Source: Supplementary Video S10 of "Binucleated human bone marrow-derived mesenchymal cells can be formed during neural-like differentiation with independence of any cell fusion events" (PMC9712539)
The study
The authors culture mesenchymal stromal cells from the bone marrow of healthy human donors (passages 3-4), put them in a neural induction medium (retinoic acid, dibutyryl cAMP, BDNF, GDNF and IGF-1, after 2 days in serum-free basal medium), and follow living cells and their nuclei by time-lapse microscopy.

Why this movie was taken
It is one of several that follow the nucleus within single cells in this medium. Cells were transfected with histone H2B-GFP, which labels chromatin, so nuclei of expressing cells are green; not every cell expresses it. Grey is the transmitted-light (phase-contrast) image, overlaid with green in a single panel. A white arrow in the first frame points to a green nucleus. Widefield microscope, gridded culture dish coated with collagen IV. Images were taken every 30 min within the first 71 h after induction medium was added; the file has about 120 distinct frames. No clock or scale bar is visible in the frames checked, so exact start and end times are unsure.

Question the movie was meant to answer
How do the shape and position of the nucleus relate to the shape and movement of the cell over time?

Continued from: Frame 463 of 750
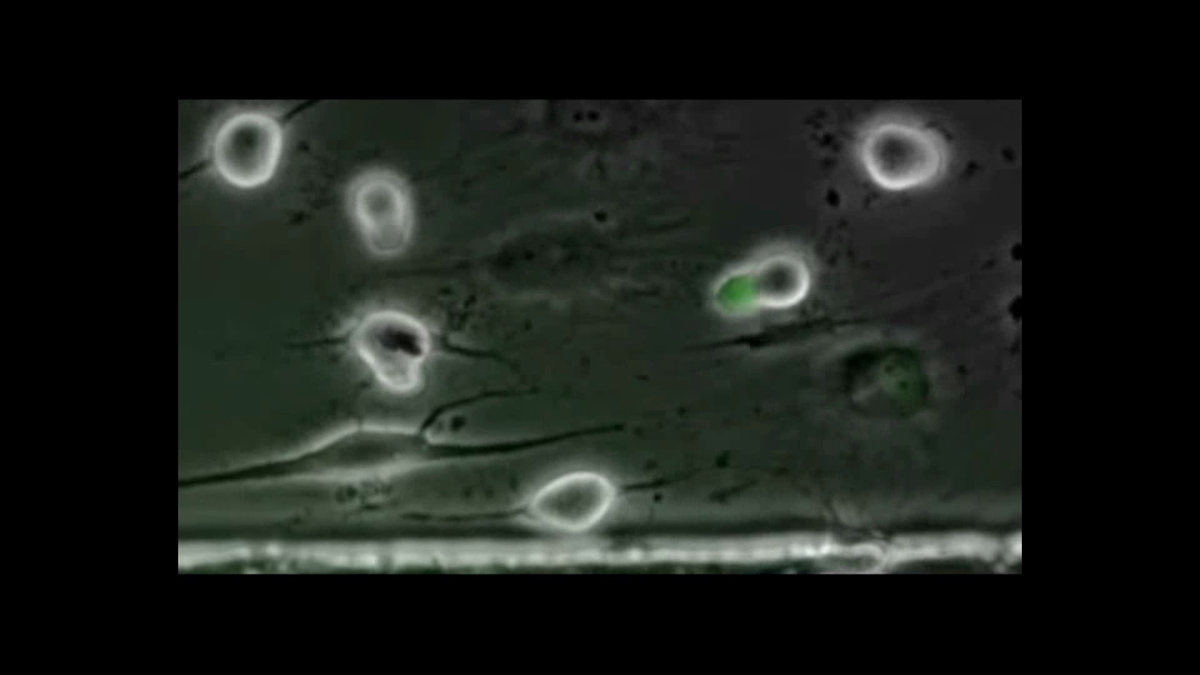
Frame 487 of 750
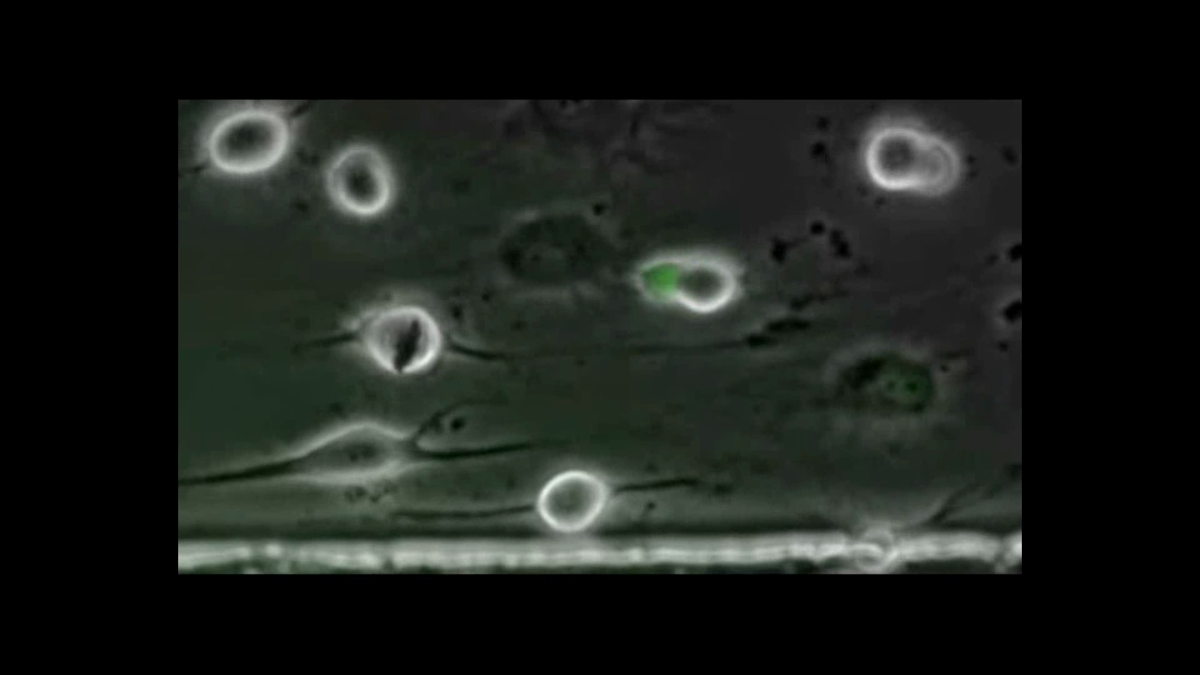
The arrowed cell now crawls most of a body length with its nucleus in front. The nuclear lobe leads step by step, and the cytoplasmic lobe follows: its rear first becomes ragged and the waist shallower, then it rounds up, trailing a thin strand. This resembles rear detachment leaving a retraction fibre, with contraction behind pushing the nucleus or traction ahead pulling it. The H2B-GFP mass stays single and uncondensed, so the lobe's earlier displacement now coincides with a direction of travel, though one episode cannot show that the nucleus sets it. In other amoeboid cells, such as Dictyostelium, the nucleus also tends to lie toward the expanding front, ahead of the centrosome (PMC9179490).

The neighbours' lobes prove reversible: the inclusion-bearing cell resorbs its own and rounds up while its inclusion turns, suggesting the cell interior rotates, and an upper neighbour also loses its lobe as it shifts. The top rounded cell instead enlarges one. The low central cell gathers into a dark oval, echoing the second labelled cell, whose nucleus stays eccentric.

The spindle cell's body grows shorter and its longer branch appears to withdraw, so that outgrowth is not stable.

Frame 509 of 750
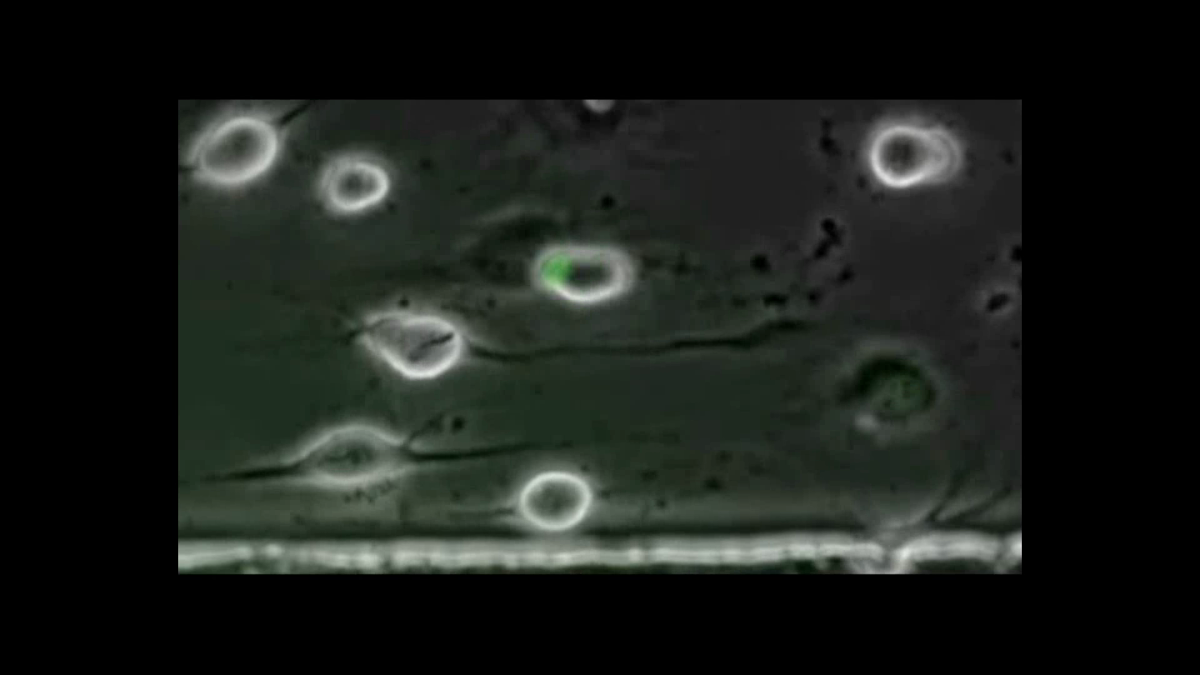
The arrowed cell keeps crawling with its nucleus in front, covering about another body length, but now without the dumbbell neck. The waist fades and the nucleus, more compact, caps the leading end of a smooth oval body. A nucleus-first arrangement therefore does not need a persistent constriction; traction ahead or rear contraction could still drive travel. H2B-GFP shows one undivided mass. The cell reaches the low central cell, whose dark body becomes partly hidden and less distinct, perhaps through contact or overlap.

The second labelled cell contracts further: its cytoplasm becomes rounder and darker, a small bright bulge appears late at its edge, and its nucleus stays eccentric.

The inclusion-bearing cell briefly protrudes on its lower flank, seen in only one image, then tapers toward its shorter arm while its inclusion appears slimmer, probably because it turned. The cell beside the grid line shifts modestly as its arm on the far side fades, consistent with losing a trailing attachment. The spindle cell thickens and its fork thins, so contraction now dominates there too.

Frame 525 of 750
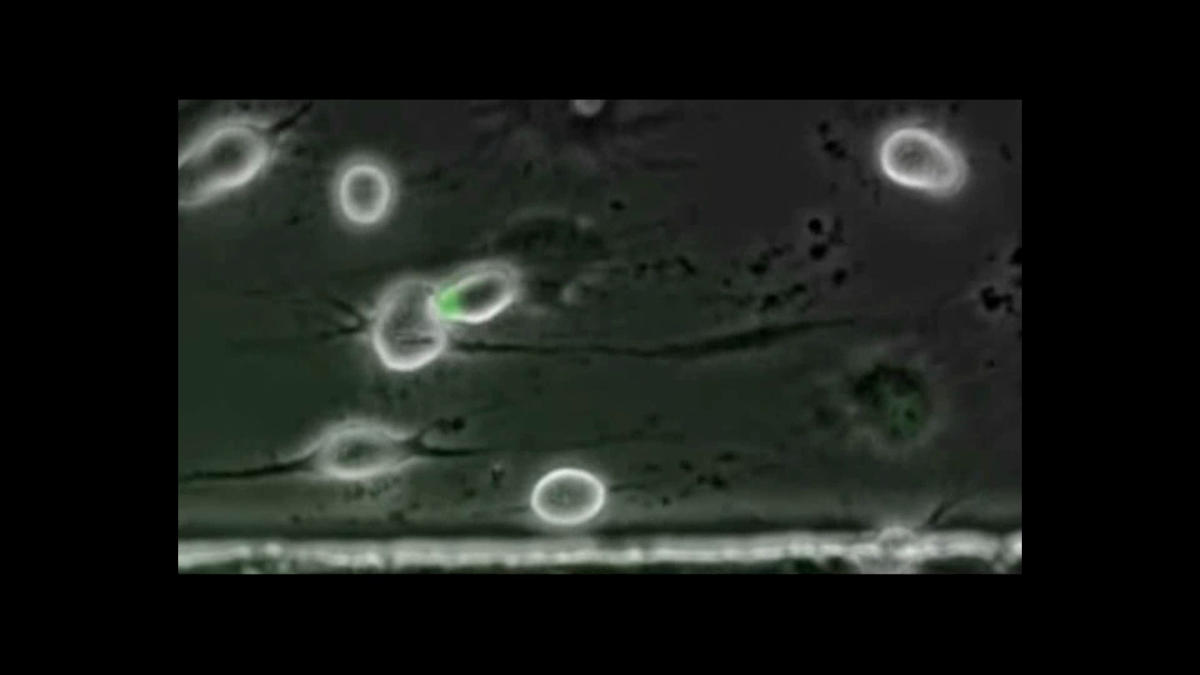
The arrowed cell makes another nucleus-first run, more than a body length, most of it within one 30-min step, then slows and pivots as its nuclear end meets the inclusion-bearing cell. The H2B-GFP mass caps the leading tip during the run, then becomes blunter at the contact while the rear swings aside. The neighbour may act as an obstacle or an adhesive partner; overlap in projection is also possible. A small bright fragment in its wake could be trailing membrane or part of the low central cell, which becomes clear again, so that cell was merely overlapped.

The inclusion-bearing cell raises a rounded lobe beside its shorter arm before contact, then broadens it into a taller body. Contact therefore did not start this protrusion; cortical pressure or its unlabelled nucleus pushing outward could. The upper cell opposite absorbs its lobe into a smooth oval.

The second labelled cell loses its edge bulge and its compact outline becomes ragged, with the nucleus still eccentric: its contraction pauses or partly relaxes. The spindle cell's longer branch thins further.

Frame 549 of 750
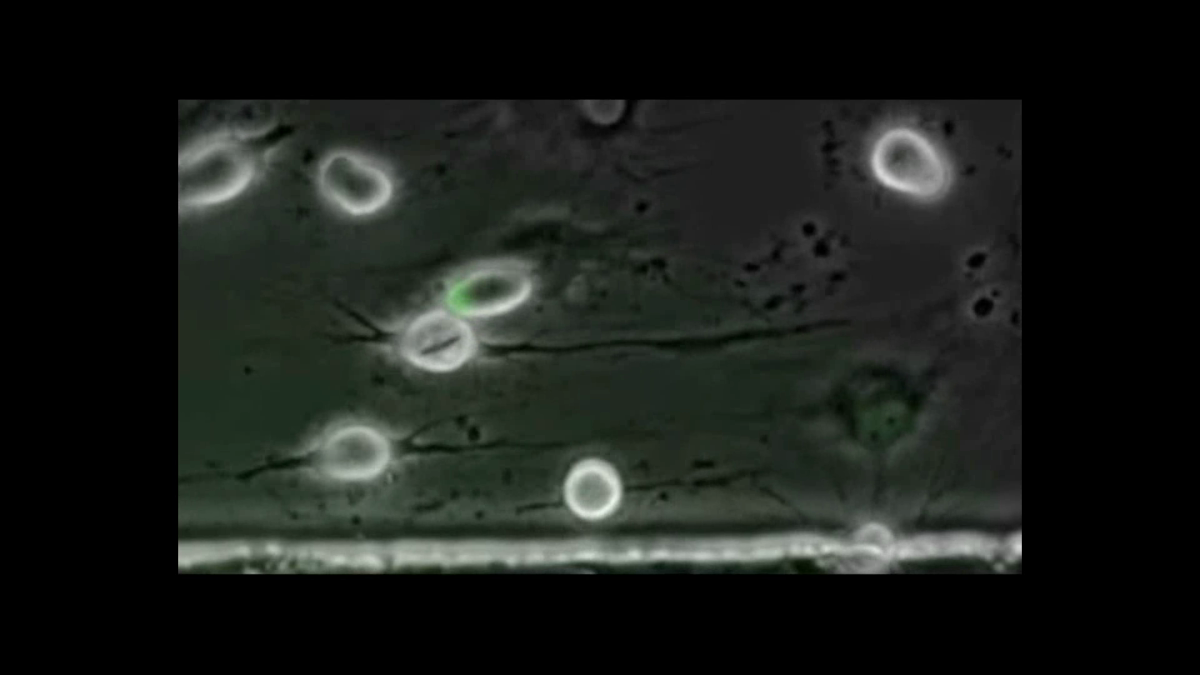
The arrowed cell's nucleus-first travel stalls at the contact. The cell swings level and slightly back, then tilts again, with its H2B-GFP mass, still single, held at the end nearest its neighbour and finally thinner. The neighbour probably blocks it, although weak traction could also stop it; a nucleus at the leading end is not enough to sustain movement.

The inclusion-bearing cell resorbs its tall lobe and becomes round, as with its earlier lobes. Its inclusion now forms a sharp dark bar resembling a metaphase plate, but it long predates this rounding and the cell lacks reporter, so division is unsupported.

Retraction reaches the forked spindle cell, which keeps its shape until late, then abruptly balls up while its arms hold, probably as lateral adhesions fail. The cell beside the grid line rounds gradually, then jumps along its arm, leaving a thin strand, consistent with rear release.

The second labelled cell becomes angular, its nucleus broad with a clear nucleolus. Below it, a cell on the grid line rounds beneath a fan of fine fibres, probably retraction fibres.

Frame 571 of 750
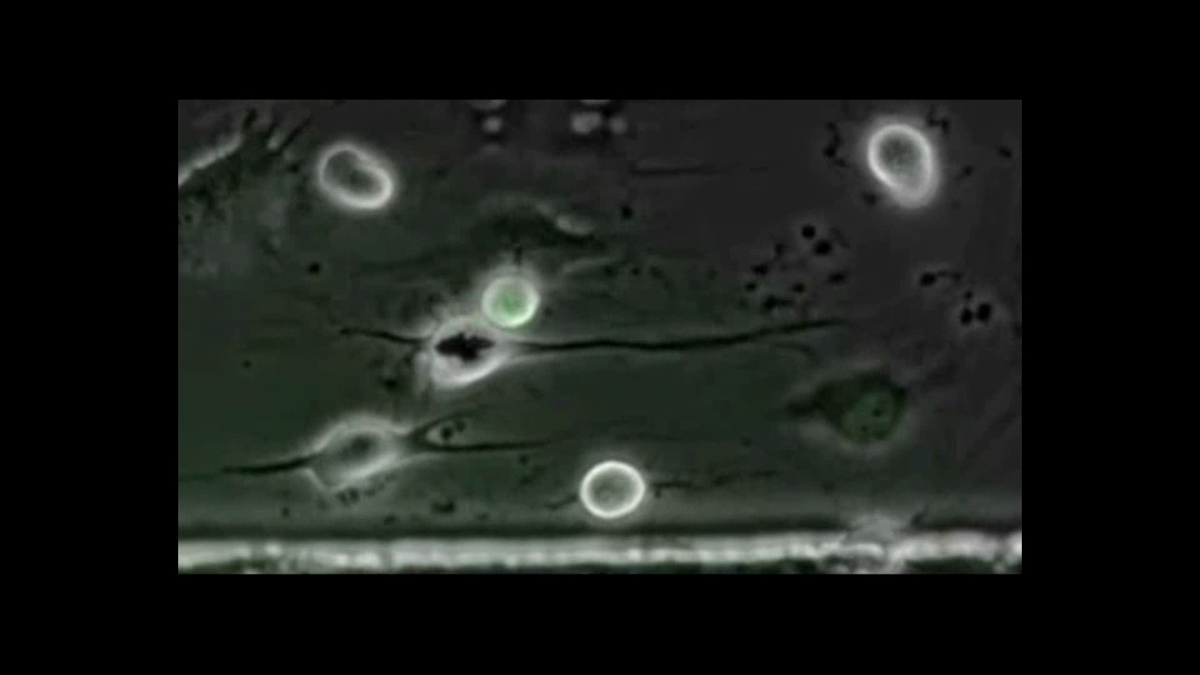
The arrowed cell abruptly changes from a tilted oval into a compact sphere late in the interval, and its H2B-GFP signal changes from a cap at the contact to a dimmer, central disc. Cortical tension could have rounded the cell and recentred its nucleus, or the weakly attached oval could have tipped on end, so that we look along its axis. The signal stays undivided, with no resolved chromosomes.

The inclusion-bearing cell bulges below and regains tapered arm bases while its bar first blurs, then broadens into an irregular patch. A flattish inclusion turning face-on would do this, further weakening the metaphase reading.

Respreading now looks convincing: one rounded neighbour at the edge of the field becomes angular, then flat with a spiky margin. The forked spindle cell also reverses its brief rounding, becoming polygonal with a pale lobe on one flank and a weaker halo, consistent with new adhesions. The cell beside the grid line instead stays round.

The second labelled cell smooths into a teardrop, its nucleus, with clear nucleoli, lying opposite the tapering end.

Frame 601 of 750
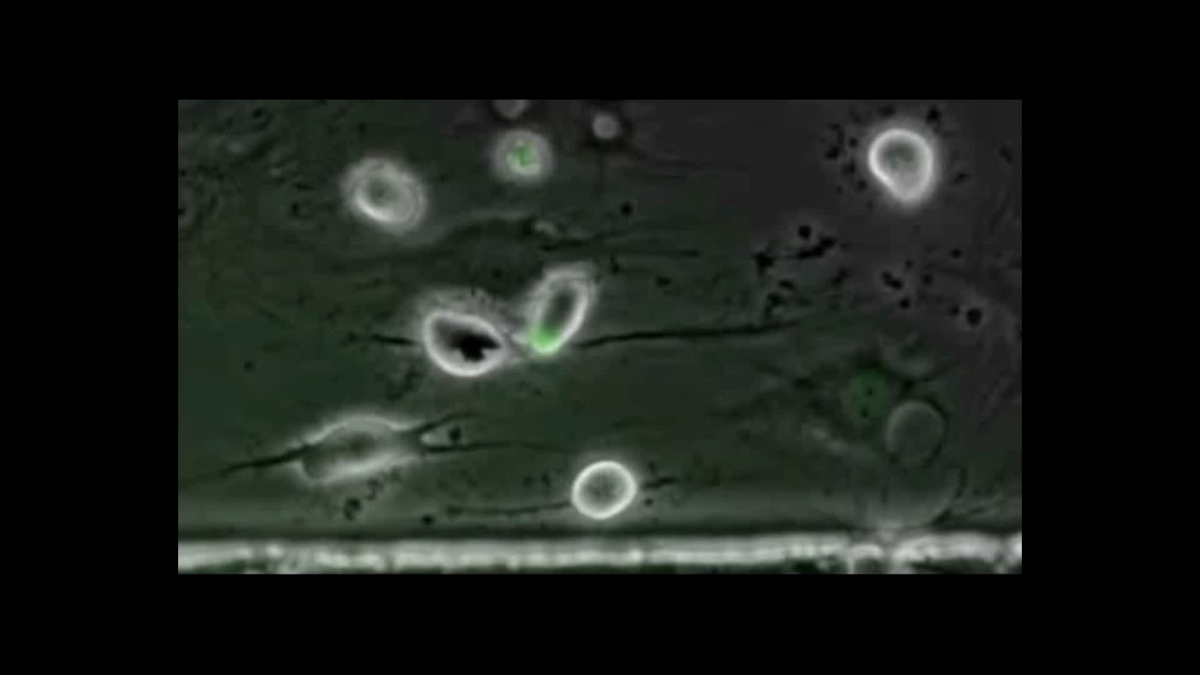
The arrowed cell regains its polarized form, with its nucleus capping one end of an oval. Its sphere was brief, so tipping on end now seems likelier than true recentring. The cell then pivots around its neighbour's shoulder and swings its nuclear end down to the base of that cell's long arm. It ends slightly separated from the neighbour's body, so the obstacle can be skirted; the cell may be using the arm as a track. H2B-GFP stays a single mass, blunter, then narrower.

The inclusion-bearing cell spreads a pale lobe away from the contact, then draws it in abruptly and rounds up. The formerly forked spindle cell flattens over broad arm bases, strengthening the respreading reading.

The second labelled cell's dark teardrop pales and broadens progressively, so its contraction is relaxing while the nucleus stays broad with nucleoli. Two pale spheres appear beside it in the last step; they could be large blebs or floating bodies. A rounded cell with patchy H2B-GFP appears above at the same time, probably loose and drifting in; its chromatin may be condensed, from mitosis or death.

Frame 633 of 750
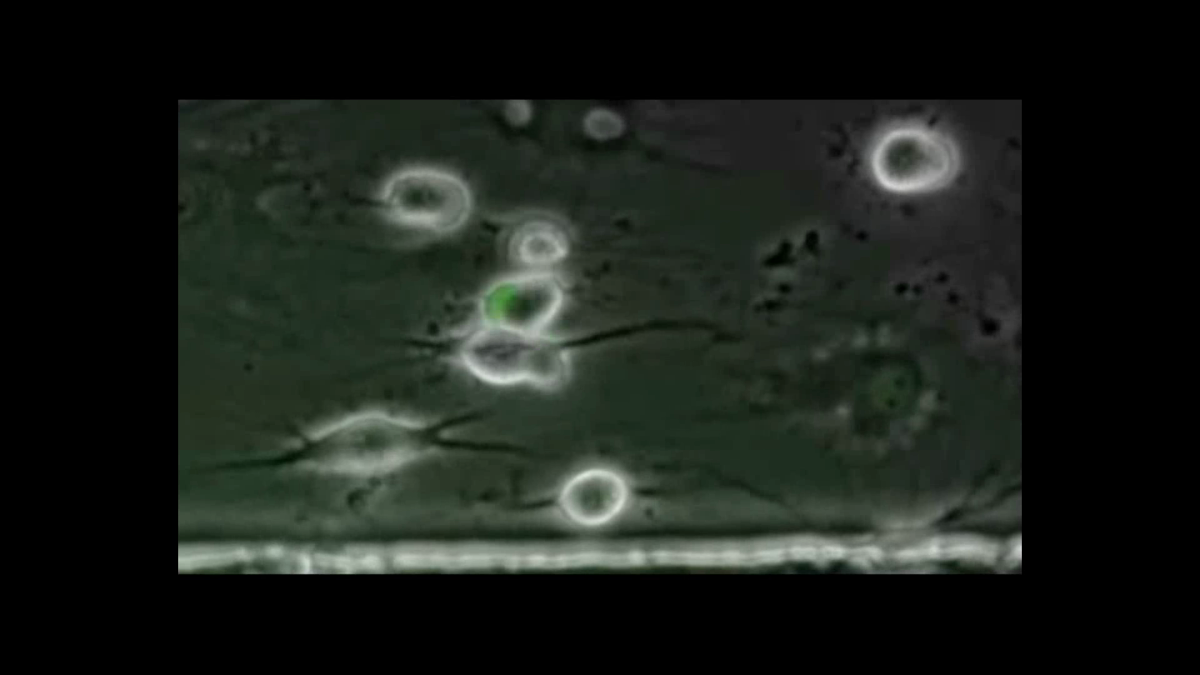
The arrowed cell holds its nuclear end against the base of its neighbour's long arm for most of the interval, then abruptly swings onto the neighbour's upper flank. The H2B-GFP mass stays single and at one end, becoming a broad crescent at the cell's outer tip. The whole cell therefore seems to have pivoted, although half an hour between images leaves room for the nucleus to have moved internally. The neighbour probably helped displace it: the inclusion-bearing cell first elongates toward and beneath the contact, then forms a rounded lobe where the nuclear end had been. A small round body also arrives at the arrowed cell in that step, so a passive push is possible.

The patchy-H2B cell and both pale spheres vanish within one step, and another body briefly appears near the second labelled cell. These were probably floating, not blebs of that cell. Its nucleus remains broad with nucleoli, but its dark body ends rounder, fringed by small bright bumps, perhaps blebs or retracting edges. The respread former spindle cell becomes more lens-shaped between its arms and sends fine processes from an arm base. The cell beside the grid line stays round.

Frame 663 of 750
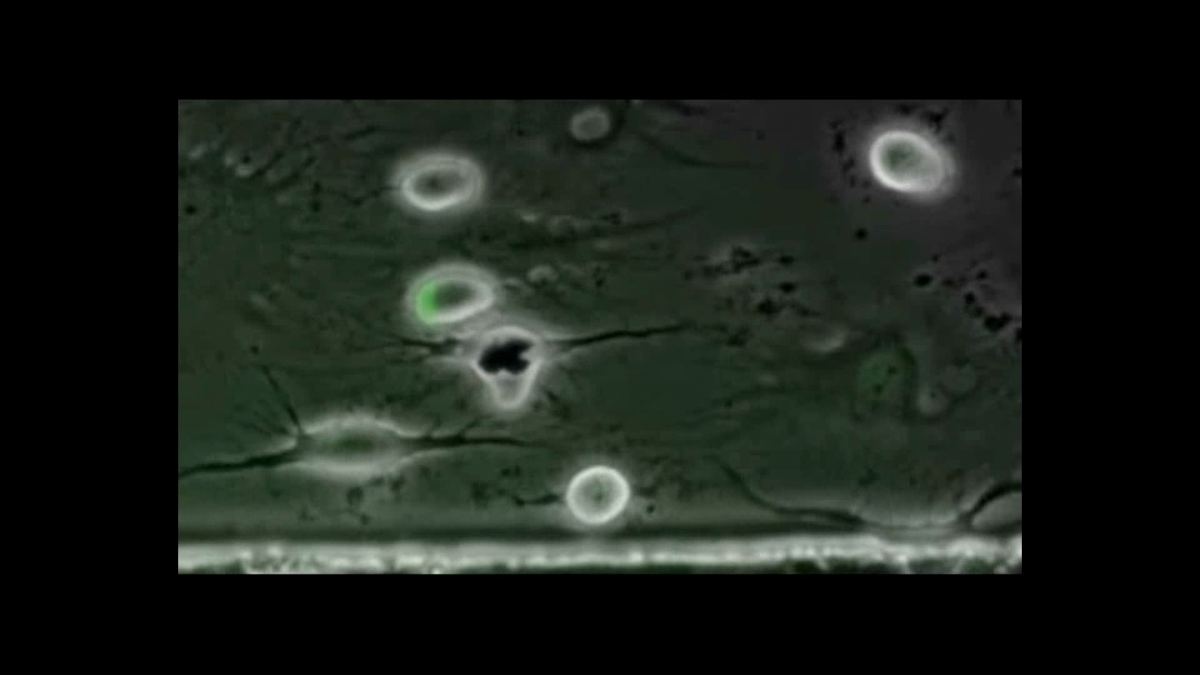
The arrowed cell breaks away from its neighbour and resumes nucleus-first travel, covering most of a body length. The H2B-GFP mass, single and without visible chromosomes, narrows into a crescent against the leading cortex, while the rear briefly tapers to a thin tail before becoming rounded again, consistent with rear release. The small round body is gone early, yet travel continues, so a passive push cannot explain the whole movement. Traction ahead or rear contraction is more likely.

The inclusion-bearing cell resorbs one lobe, extends another and shifts it to its lower side, where it tapers and persists over several images. An ordinary bleb would not last so long, so a nucleus-filled lobe or a sustained cortical bulge is more likely. Its inclusion becomes dark and irregular, more like a dense aggregate than a metaphase plate.

The second labelled cell loses its dark, bump-fringed body while its nucleus stays broad with clear nucleoli, suggesting that its contraction relaxes and its cytoplasm flattens. The respread former spindle cell gains more fine processes at one arm base, supporting respreading with outgrowth. The cell beside the grid line stays round.

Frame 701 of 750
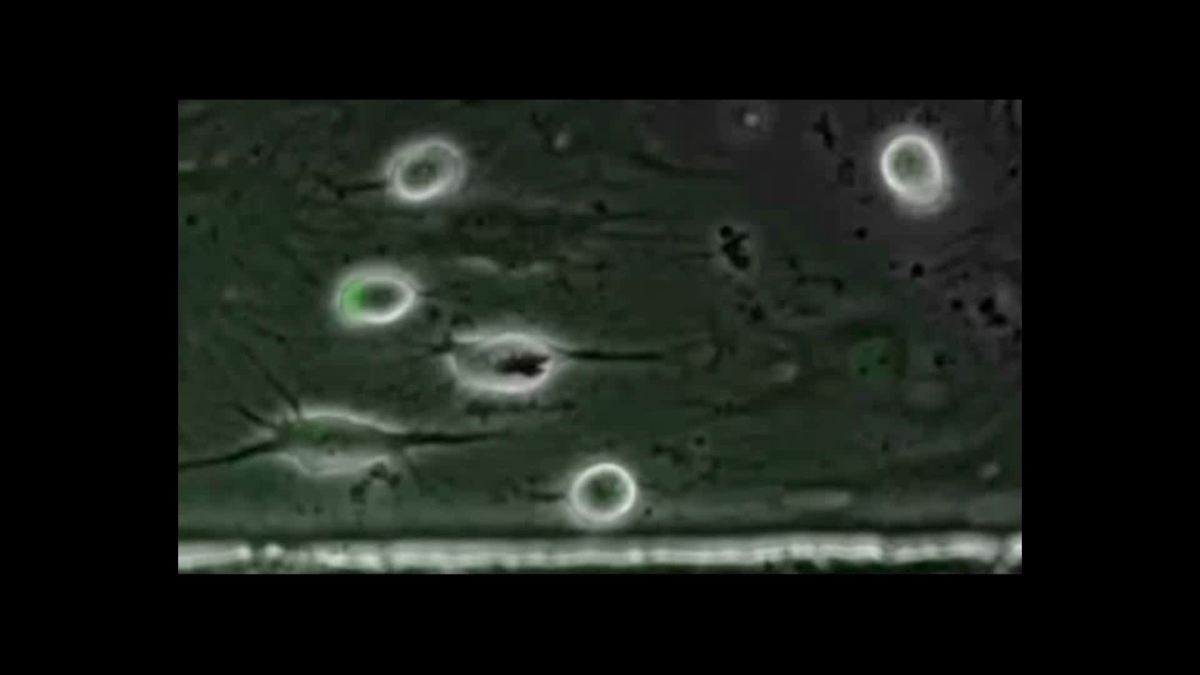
The arrowed cell keeps travelling nucleus-first with no neighbour in contact, covering nearly another body length: one quick step, then near-standstill for about an hour, then accelerating again. A neighbour's push is therefore not needed. The single H2B-GFP mass stays at the leading cortex but thickens from a thin crescent into a blunter cap with a hollowed rear face, as if the thick cytoplasm behind indents it. The nucleus is thus reshaped without losing its front position.

The inclusion-bearing cell's lower lobe swings toward the shorter arm, then broadens and merges into a lens-shaped body along both arms, with the inclusion left at the far end. The lobe's contents, perhaps the nucleus, are absorbed into this elongation, so early respreading is possible, though its earlier lobes reversed.

The former spindle cell flattens further and fans out fine processes, supporting respreading, while the cell beside the grid line stays round. The scallop-edged cell on the grid line loses its long arm within two steps, probably through adhesion failure. The second labelled nucleus stays undivided, its cytoplasm flat.

